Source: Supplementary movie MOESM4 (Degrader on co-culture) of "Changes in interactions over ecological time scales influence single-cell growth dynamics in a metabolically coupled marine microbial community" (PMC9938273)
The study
The authors study a two-species marine bacterial community supplied with a chitin oligomer (0.1% chitopentaose). Vibrio natriegens, the degrader, secretes chitin-cleaving enzymes; Alteromonas macleodii, the cross-feeder, cannot use chitin or its breakdown products and relies on by-products of the degrader. Cells in a microfluidic chip are fed continuously from a growing batch culture, so they experience its changing medium but cannot alter it.

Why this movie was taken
It shows wild-type degrader cells in one growth channel (25 x 1.4 x 1.26 µm) of a mother machine, fed from a batch culture containing both species. Companion movies show the other combinations of species and feeding culture. Imaging is phase contrast with no fluorescent marker, one frame every 5 min at room temperature; the printed clock reads hours:minutes, 00:00 to 39:55. Cells can be lost from the channel. There is one panel and no scale bar.

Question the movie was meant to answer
Do the degrader cells grow and divide in this environment, and does their growth change over the recording, and when?

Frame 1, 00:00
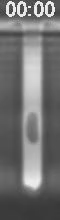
A single wild-type *Vibrio natriegens* cell sits in the closed half of the growth channel. It is a short, plump rod, dark because its dense cytoplasm shifts the phase of light, with no clear constriction that would mark an approaching division. Empty channel on both sides leaves it room to elongate and for its daughters to spread, though cells near the open end can be swept into the feeding flow.

This species makes its living by secreting chitinases that cut chitin oligomers into GlcNAc and short oligomers, which it imports for carbon, nitrogen and energy. In other vibrios, rapid growth on such sugars spills acetate and other by-products, the kind of resource a cross-feeder like *Alteromonas* can use.

Here the nutrients diffuse in from a passing batch culture of both species, so this cell reports on the medium without shaping it. Its growth should depend on how far enzymes in that culture have released usable sugars, and later on whether those sugars run out. *Alteromonas* might alter this by removing by-products or competing for other nutrients.

At time zero the culture has probably released little usable sugar, so the cell may be in lag, but one frame cannot show whether it is growing.

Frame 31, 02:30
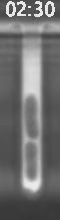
The degrader is leaving lag: it grows from the start and steadily speeds up. The founder cell lengthens by under a tenth in the first 25 minutes, then faster in each interval, and splits near its middle between 01:15 and 01:40. By 02:30 the two daughters are each longer than the founder was at time zero. Combined length was increasing at a pace that would take roughly four hours to double at first, and a little over one hour by the end.

So the earlier guess of lag holds only as slow initial growth, not arrest. The acceleration probably reflects chitinases in the feeding culture releasing more usable sugar, with the cell building ribosomes and uptake systems to match. Recovery from its pre-culture state could look the same, and this channel alone cannot separate them.

Both daughters elongate at similar rates, so nutrients evidently reach the closed end. The inner daughter shows a faint mid-cell waist, possibly the start of its next septum.

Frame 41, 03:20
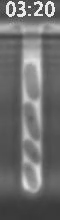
The degraders are now growing fast and dividing. Both daughters show a mid-cell septum by 02:40 and have split by 02:45, giving four cells about 60 to 90 minutes after the first division. The faint waist noted in the inner daughter was therefore a real division site, and the sisters remain nearly synchronous.

Summed cell length rises about one and a half times over the interval. The outermost pole advances slowly at first and roughly twice as fast by the end. The innermost cell now abuts the closed end, so new growth pushes the lineage toward the mouth and the cells pack obliquely, probably because the channel is wider than they are.

The two outer cells lengthen by about half after division, the two inner ones by less. A shallow nutrient gradient could explain this, but tilting and widening make inner growth harder to judge. The outermost cell also looks paler, perhaps from lower cytoplasmic density or a different focal height. Continued fast growth fits rising sugar supply, with no sign of limitation yet.

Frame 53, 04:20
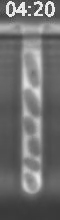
The degrader lineage keeps growing and completes another round of division, and growth now pushes cells out of the channel. The two outer cells divide by 03:45, about an hour after their own birth. The two inner cells follow between 04:00 and 04:10, so the near synchrony has broken. Both daughters of the outermost cell then leave at the mouth, one by 03:55 and the other by 04:15. Six cells remain of eight produced, so cell count now understates growth.

The second cell's descendants gain about 65% in summed length over the hour. The two inner cells each gain about 50% in the fifty minutes before they divide, close to the second lineage's pace over the same time, and their summed length drops only as they split into stubby daughters. Any nutrient gradient is therefore slight here, and this hour does not clearly strengthen the case for it.

The new outermost cell also looks pale near the mouth, so the earlier paleness was probably optical rather than low cytoplasmic density. A compact dark spot passes to just one of its parent's daughters; it may be an inclusion, but is unidentified.

Sugar supply evidently still supports fast growth.

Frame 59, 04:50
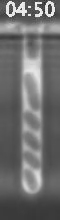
The degraders spend this half hour elongating rather than dividing, so the six cells remain and growth shows as displacement toward the mouth. The second cell from the mouth lengthens by about a third, which projects to a doubling in a little over an hour, close to its recent pace. It is already about an hour old, the age at which its parent divided, but shows no clear septum yet.

The four inner cells first settle into a regular oblique stack by 04:25, which absorbs some of the push. Their stack then extends only about a tenth by 04:50. Slower growth there still fits a shallow nutrient gradient, but cells can also widen or rotate without lengthening the stack.

The outermost cell, still carrying its dark spot, is pushed out gradually until 04:45, then slides ahead of its neighbour and leaves a fluid-filled gap. Growth alone cannot open that gap; passing flow probably pulled on the protruding cell. Its departure would be mechanical loss, not death or nutrient limitation.

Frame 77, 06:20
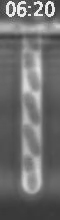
The degraders keep growing and dividing, but the inner ones now take longer per cycle. The long cell behind the outermost one divides between 04:50 and 05:05, just over an hour after its birth. The four inner cells elongate without dividing until after 06:05. By 06:20 the innermost and the one nearest the mouth have split, roughly two hours after birth, while the two between them are still long and undivided.

The inner lineage's stack extends about 1.7-fold over the 90 minutes, so slower cycling does not mean arrest. The stack lengthens faster late on, but cells tilting toward the channel axis inflate that. Limited nutrient penetration past crowded neighbours is one explanation; a change in the feeding medium is another, since a cell near the mouth also seems to elongate more slowly than its parent did.

The protruding cell was still present at 05:05 and gone by 05:20, and one newly divided daughter is lost by 05:50. Continuing growth refills the mouth after these losses.

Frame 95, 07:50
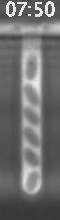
The degraders finish this round of division, then elongate without another clear division for the next hour. The two long cells left in the middle divide by 06:35 and 06:45, so all four inner cells from the earlier round have now produced daughters. The innermost pair, already separate at 06:20, is still undivided at 07:50, at least 90 minutes after birth, so cycles remain longer than the first fast ones.

The six innermost cells barely extend along the channel between 06:50 and 07:20, then take up clearly more length by 07:50. Their own long axes gain only about 5% in the first half hour and about 14% in the second, part of that in a single step at 07:25 when the crosswise stack loosens. Reorientation therefore exaggerates both the pause and the rebound. Over the whole hour they gain roughly a fifth, a doubling time near four hours against about two before, so growth has slowed, from poorer nutrient penetration or a changing medium, but has not stopped.

Three outermost cells leave in turn, by 06:40, by 07:25 and by 07:50, more than growth behind them would replace. The new outermost cell flips its tilt and then turns along the channel, probably freed from its neighbours' contact.

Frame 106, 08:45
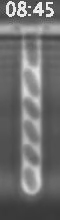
The degraders are still growing, but much more slowly than in their first rounds, and none of the six divides or leaves. The five cells behind the outermost extend their stack by only about 14% in 55 minutes, mostly in small steps, and tilting toward the channel axis contributes some of that. The innermost pair is now at least two hours and twenty-five minutes old without a clear septum, already longer than the roughly two-hour cycle before it.

The slowdown reaches toward the mouth: the second cell from the opening lengthens by about a quarter, against roughly 65% per hour for its early ancestors. Poor penetration past crowded neighbours should spare cells near the mouth, so a poorer feeding medium looks likely, perhaps from falling sugar or oxygen in the batch culture. Position still matters, however, because the four deeper cells lengthen by only about a tenth in the same time, a doubling time of roughly four to seven hours against about three for the second cell. One channel cannot separate the two fully.

The outermost cell moves ahead of its neighbour between 08:10 and 08:20, faster than growth behind it explains, so flow probably tugged it toward the mouth.

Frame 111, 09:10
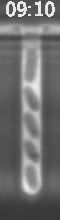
The degraders lose their outermost cell and keep growing slowly, with no division in the five that remain. The lost cell is still in the mouth at 08:50 and gone by 08:55, most likely pulled out by the feeding flow after sliding ahead earlier.

In that same step the next cell jumps outward and swings to lie along the channel, and the cells behind it shift progressively less toward the closed end. Such a sudden, graded shift points to relaxing contacts or fluid drag, not growth, so this stack extension should not be counted as growth. Over the next 15 minutes the four inner cells extend by only 3 to 4%, matching the slow pace before. The long outer cell appears to lengthen by about a tenth, without a clear septum, although the optical edge of the mouth blurs its outer pole. The cell facing the medium is thus probably growing faster than those behind it, yet still more slowly than the early cells. That fits a poorer feed combined with better access at the opening.

A dark spot becomes clearer near the inner pole of the second cell from the closed end; it may be a storage inclusion or a focus change, and remains unidentified.

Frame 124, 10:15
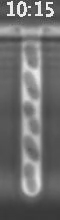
The degraders are dividing again, though on a much longer cycle. The long outermost cell splits between 09:30 and 09:40, and its outer daughter is carried into the mouth by 09:55 and gone by 10:00. The middle cell of the stack develops a waist by 10:00 and has split by 10:15. Both mothers were born between 06:35 and 06:45, so their cycles lasted three hours or slightly more, against about one in the early rounds. The innermost cell, nearly four hours old, now has a waist too, possibly its next septum.

At 09:15 the whole column shifts toward the mouth in one frame, the innermost cell swinging off the closed end, and is back in place at 09:20. A pulse of fluid or pressure can do this; growth cannot, and it shows that cells here can be moved bodily without growing.

The inner stack extends about 3% in the first half hour and 13% in the next 35 minutes, though tilting and division can inflate the later gain. The new inner daughters are short and stubby, which fits the smaller size of slowly growing bacteria elsewhere. Division therefore continues under apparently poorer feeding, without clear recovery.

The dark spot now lies nearer mid-cell, so it was not a fixed polar structure, if it is the same object.

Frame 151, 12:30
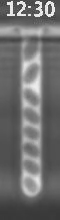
The degraders complete another slow round of division. The innermost cell, whose waist was therefore a true division site, has split by 10:35, the long cell near the mouth by 11:20 and the long inner cell by 11:45. With the middle cell's earlier split, all four inner cells have now divided, after cycles of roughly three and a half to more than five hours. The old outermost cell leaves between 11:05 and 11:10, so eight cells remain.

The two long mothers are still lengthening before they split: the one near the mouth by about a sixth in half an hour, the inner one by about a fifth in an hour. They simply divide at a much shorter length than the early cells did, so their daughters are short and ovoid. That fits the small size of slowly growing bacteria better than septation after growth has stopped, although reductive division, as in starving vibrios, could contribute.

From 10:40 the innermost lineages extend by about a fifth in nearly two hours, partly through tilting. A sudden outward shift at 11:45 comes with a division and turning cells, not extra growth. No division follows 11:45, and the stack even shortens slightly after 12:10 as short daughters turn crosswise. More cells here do not mean recovery; declining feed quality remains likely.

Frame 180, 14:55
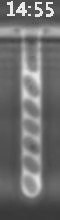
The degraders lengthen slowly without dividing for the whole interval, so feeding has slowed them but not arrested them. The old outermost cell is lost through the mouth between 12:55 and 13:00, and seven cells remain.

The six innermost cells extend their stack by about 12%. Roughly half comes in the first half hour, as they tilt back toward the channel axis. Their own long axes also grow, by about 13 to 17% in the five deepest and by about 20% in the cell second from the mouth, so the deeper ones would need roughly half a day to double. The cell that becomes outermost at 13:00 is far faster: it lengthens about a quarter between 13:00 and 14:00 after straightening, a doubling time near three hours, before its outer pole blurs in the mouth. Nutrients or oxygen are therefore probably best at the opening, and fall off within the first one or two cells.

Continued elongation after the short divisions weakens the idea of purely reductive, starvation-driven septation; slow growth at small size fits better. The inner cells are probably living on a scarce residual supply. A dark mid-cell spot in the third cell from the closed end remains unidentified.

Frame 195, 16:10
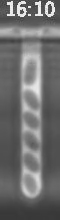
The degraders keep growing slowly, and none of the six cells that remain divides. The five innermost extend their stack by about 9% in 75 minutes, but most of that comes between 15:10 and 15:30, when the cell beyond them swings to lie along the channel and contacts probably relax. From 15:30 the gain is only 3 to 4% in 40 minutes, still partly tilt. The swung cell lengthens by roughly a tenth between 15:20 and 16:10, once its angle is steady. Slow elongation beside the mouth as well as deep inside still fits scarce feeding more than crowding.

The outermost cell protrudes into the feeding flow at 15:10, yet only a shorter cell occupies the mouth at 15:20. It probably divided and lost its outer daughter, though the split itself is not visible; this would support its faster elongation noted earlier. The remaining cell leaves between 16:00 and 16:10, probably mechanically. The youngest inner cells are now nearly four and a half hours undivided.

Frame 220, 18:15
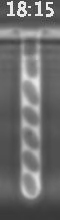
The degrader nearest the mouth is now growing faster than its neighbours and, by 18:15, has apparently divided. It lengthens by roughly a quarter by 17:30 and perhaps by 40% by 17:55, mostly after 16:50, although straightening and the optical edge of the mouth exaggerate the gain. A waist appears by 18:05, and the bright gap that separates two short cells at 18:15 was absent at 17:55; it lies close to the mouth, so the septum is probable rather than certain. This cell was born at the division seen by 10:15, so its cycle lasted about eight hours.

The next cell inward, its sister from that division, gains about a fifth, and the four deeper ones about a tenth, none dividing. Poor feeding and position therefore probably act together, because when sugar or oxygen is scarce, outer cells can take up much of it before it diffuses inward. Faster growth outside does not by itself show that the feed has improved.

In the third cell from the closed end, the dark spot lies near the inner pole at first and toward the outer end by 17:35, so if it is one object it is mobile.

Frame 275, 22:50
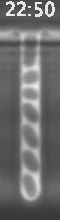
The degraders finish one more division and then nearly stop elongating, so the slow-growth phase seems to be giving way to near arrest. Growth until 19:45 is still strongest toward the mouth: the long fifth cell from the closed end lengthens by a little over a fifth and develops a waist, while the four deeper cells gain only a few percent. The fifth cell has split by about 20:00, roughly ten hours after its birth and two hours after its sister nearer the mouth, into two short daughters that then turn crosswise. Neither lengthens more than a few percent between 20:30 and 22:50, and the inner stack also holds steady.

The old outermost cell is lost between 19:15 and 19:20, so seven cells remain. Its successor changes little from 20:30 to 22:05, then swings to lie along the channel, which makes its late extension doubtful as growth.

A stall reaching close to the mouth favours exhaustion of usable sugar or another nutrient in the feeding culture over crowding alone, though accumulated acids could contribute. The cells remain intact and dark, with no sign of lysis, as expected for entry into stationary phase.

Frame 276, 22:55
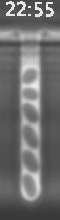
The degraders lose their outermost cell within this one five-minute step, leaving six, and the loss is not driven by growth. The five deeper cells hold their positions and sizes, so nothing pushed from behind. The lost cell had recently swung to lie along the channel with its outer end in the mouth, where passing flow could pull it out. Active swimming is possible, since *V. natriegens* can be flagellated, but one frame interval cannot show it. Lysis is less likely, because only clear medium remains, with no pale ghost, though a fast burst and washout cannot be excluded.

The short cell next in line tilts slightly and its outer pole shifts a little toward the opening, which fits release from its neighbour's contact, not elongation. It now faces the medium directly. If crowding had been holding it back, it should resume growth; if it stays static, an exhausted feed becomes the stronger explanation.

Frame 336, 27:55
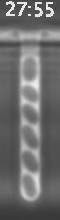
The degraders nearest the mouth resume slow growth after losing their outer neighbour, while the four deepest cells remain essentially arrested. The exposed cell gains about a fifth in length by 26:15 at nearly constant tilt and width. It then turns to lie along the channel, and by 27:55 its long axis is roughly half again its length at 22:55. The turn exaggerates that figure, because cells here look longer when they swing along the channel. Doubling would take very roughly eight to eleven hours, and no septum is visible yet.

The second cell tilts and also lengthens, by about a quarter, although its turn out of the crosswise position accounts for part of this. The four deeper cells change by no more than 1 or 2%. Growth therefore falls off steeply within two cells of the medium, as expected if the outer cells consume scarce sugar or oxygen before it diffuses inward. The feed is evidently not fully exhausted, so my preference for exhaustion over local limitation at 22:50 was too strong. A slight recovery of the feed, perhaps from recycled by-products, could also contribute. The inner cells stay intact and dark, consistent with starvation survival rather than lysis.

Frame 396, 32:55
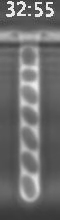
The degrader nearest the medium completes one more division after a cycle of roughly 12 hours, while its deeper neighbours stay almost static. It lengthens by about a fifth by 29:35 with its angle steady, a doubling time near six hours and so faster than before, then gains only about another tenth over the next two hours. A waist is clear by 32:05, and the two daughters are separate by 32:35. Their summed length is no greater than the mother's late length, so septation probably used envelope material and biomass built mostly earlier. The inner daughter is the shorter, a somewhat unequal split, although a crosswise turn could exaggerate that.

Before dividing, the whole cell jumps toward the mouth at 30:15 and drifts back against its neighbour by 31:15. Growth cannot explain this return; flow fluctuation or weak motility could.

The second cell gains a little under a tenth by 29:35 and then stops, and the four deepest do not change measurably, so the feed now supports growth almost only at the opening. This supports local consumption of a scarce supply, not general recovery. The cells remain intact, without visible lysis.

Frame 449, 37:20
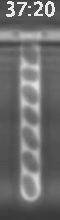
The degrader at the mouth is the only cell that clearly grows. It lengthens by perhaps a fifth to a third in nearly four and a half hours, although its tilt and the optical edge of the mouth blur the measurement. That implies a doubling time of roughly ten to fifteen hours, with no septum visible. Its inner pole stays almost in place while the outer pole advances gradually toward the medium, so this looks more like elongation than being pulled by flow. It also rocks from one tilt to the other between 34:25 and 35:10, probably passive settling against the channel walls.

Its short sister, one position deeper, gains little beyond a slight widening, and the five inner cells keep their sizes and positions. The sisters come from one mother, so their different growth fits unequal access to scarce nutrients or oxygen, though unequal size at birth could contribute. The inner cells remain intact, consistent with starvation survival, but phase contrast alone cannot show that they are viable.

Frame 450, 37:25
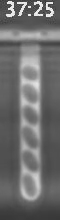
The degraders lose their outermost cell, the only one still clearly growing, and six largely static cells remain. The cell filled the mouth at 37:20 and is gone one frame later, leaving clear medium. The deeper cells keep their sizes and spacing, so growth from behind did not expel it. Its slow elongation had brought its outer pole to the opening, where flow probably pulled it out. Swimming, or lysis followed by rapid washout, remains possible, although no ghost or debris is visible.

Its short sister now faces the medium directly, with at most a slight change in tilt and no measurable lengthening. This repeats the 22:55 situation, when the newly exposed cell resumed growth. If access to scarce nutrients or oxygen was holding the sister back, it should now elongate, though at the recent ten-to-fifteen-hour doubling pace it would gain only 10 to 20% before the recording ends. Continued stasis would favour a further-depleted feed or a cell-specific difference.

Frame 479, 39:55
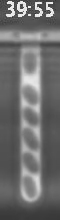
The newly exposed degrader appears to resume slow elongation, while the five deeper cells remain essentially static to the end. Up to 39:00 it tilts somewhat toward the channel axis and its long axis gains about a tenth, a doubling time of roughly nine to twelve hours. Between 39:05 and 39:10 it swings to lie along the channel and jumps into the mouth, leaving a wide gap behind. No neighbour grew to push it, so flow or weak motility probably moved it. It looks about a fifth longer in that single five-minute step, which cannot be growth and shows how strongly orientation and neighbours affect apparent length. It then seems slightly longer at 39:55, but the optical edge of the mouth makes this uncertain, and no septum is visible.

This second release again favours local access to scarce sugar or oxygen over a cell-specific defect, though less securely than at 22:55. Across the recording, the degraders accelerate over the first hours, slow from about 05:00 to 09:00, and after about 20:00 grow mainly beside the medium. The inner cells remain intact; their viability is untested.

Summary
Wild-type *V. natriegens* cells probably grow on sugars that chitinases in the passing two-species culture release, so their growth reports on a medium they cannot change. The founder cell elongates slowly from the start, accelerates and divides by 01:40; by 02:30 total cell length doubles in a little over an hour. Divisions follow about hourly until roughly 04:00, and growth pushes cells toward the mouth. Inner cycles lengthen to about two hours by 06:20, then to roughly three to five hours or more, and the last ones to eight, ten and twelve hours. Cells divide at ever shorter lengths, so by 12:30 short, ovoid cells fill the channel. Elongation continues slowly, increasingly confined to cells near the mouth, and nearly stops around 20:30 to 22:55. The outermost one or two cells then resume slow growth, most clearly after 22:55 and tentatively after 37:25, while the four deepest stay static but intact. Falling sugar or oxygen in the feed, with outer cells consuming much of what remains, probably explains this. Many cells leave through the mouth, and some shift or leave without any push from growth behind.

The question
Yes: the degraders grow and divide, and their growth changes. It accelerates over the first two and a half hours and stays fast near the mouth, doubling in about 65 minutes, until about 05:00. It slows between about 05:00 and 09:00, when the inner cells' doubling time rises from about two hours to four to seven. It continues weakly with rare divisions to about 20:00, and afterwards persists mainly beside the medium, where one more division is complete by 32:35. The divisions at 02:45, 03:45 and 04:00 to 04:10 show the fast phase; 06:20 and 12:30 show slower cycling and smaller cells; 22:55 and 39:55 show nearly unchanged inner cells. The movie answers clearly for this channel, but only partly for the environment: tilt and cell loss blur rates, and one channel cannot reveal the cause. In the companion movie fed from degraders alone, cells also slow after the first hours but grow again after about 20 hours, with a burst near 32 to 34 hours that is absent here. That could reflect *Alteromonas* changing the medium, but it compares one channel with one channel.

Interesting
1. Late growth depends on access to the medium. After the loss at 22:55, the exposed cell lengthens by very roughly half in five hours and the next by about a quarter, turning included, while the four deepest do not grow. Local consumption of scarce sugar or oxygen is likely (moderate confidence); crowding alone is less so, since *E. coli* in 15 to 20 µm dead-end channels of suitable width grows as fast as in liquid [PMC5938360]. Vary channel depth and occupancy, or supply each nutrient separately, and track single-cell growth by position.

2. Division outlasts fast growth and leaves short, ovoid cells by 12:30. The mothers were still elongating when they split, only at a shorter length than early cells, so small size at slow growth fits better than reductive division on entering starvation (moderate confidence). Measure birth size, growth rate and FtsZ rings during controlled feed reductions.

3. The four deepest cells keep their size and stay intact for about 17 hours after 22:55. This could be starvation survival, though dead cells can also stay dark (low confidence about viability). Switch to fresh GlcNAc medium and score regrowth, with a membrane-integrity dye.

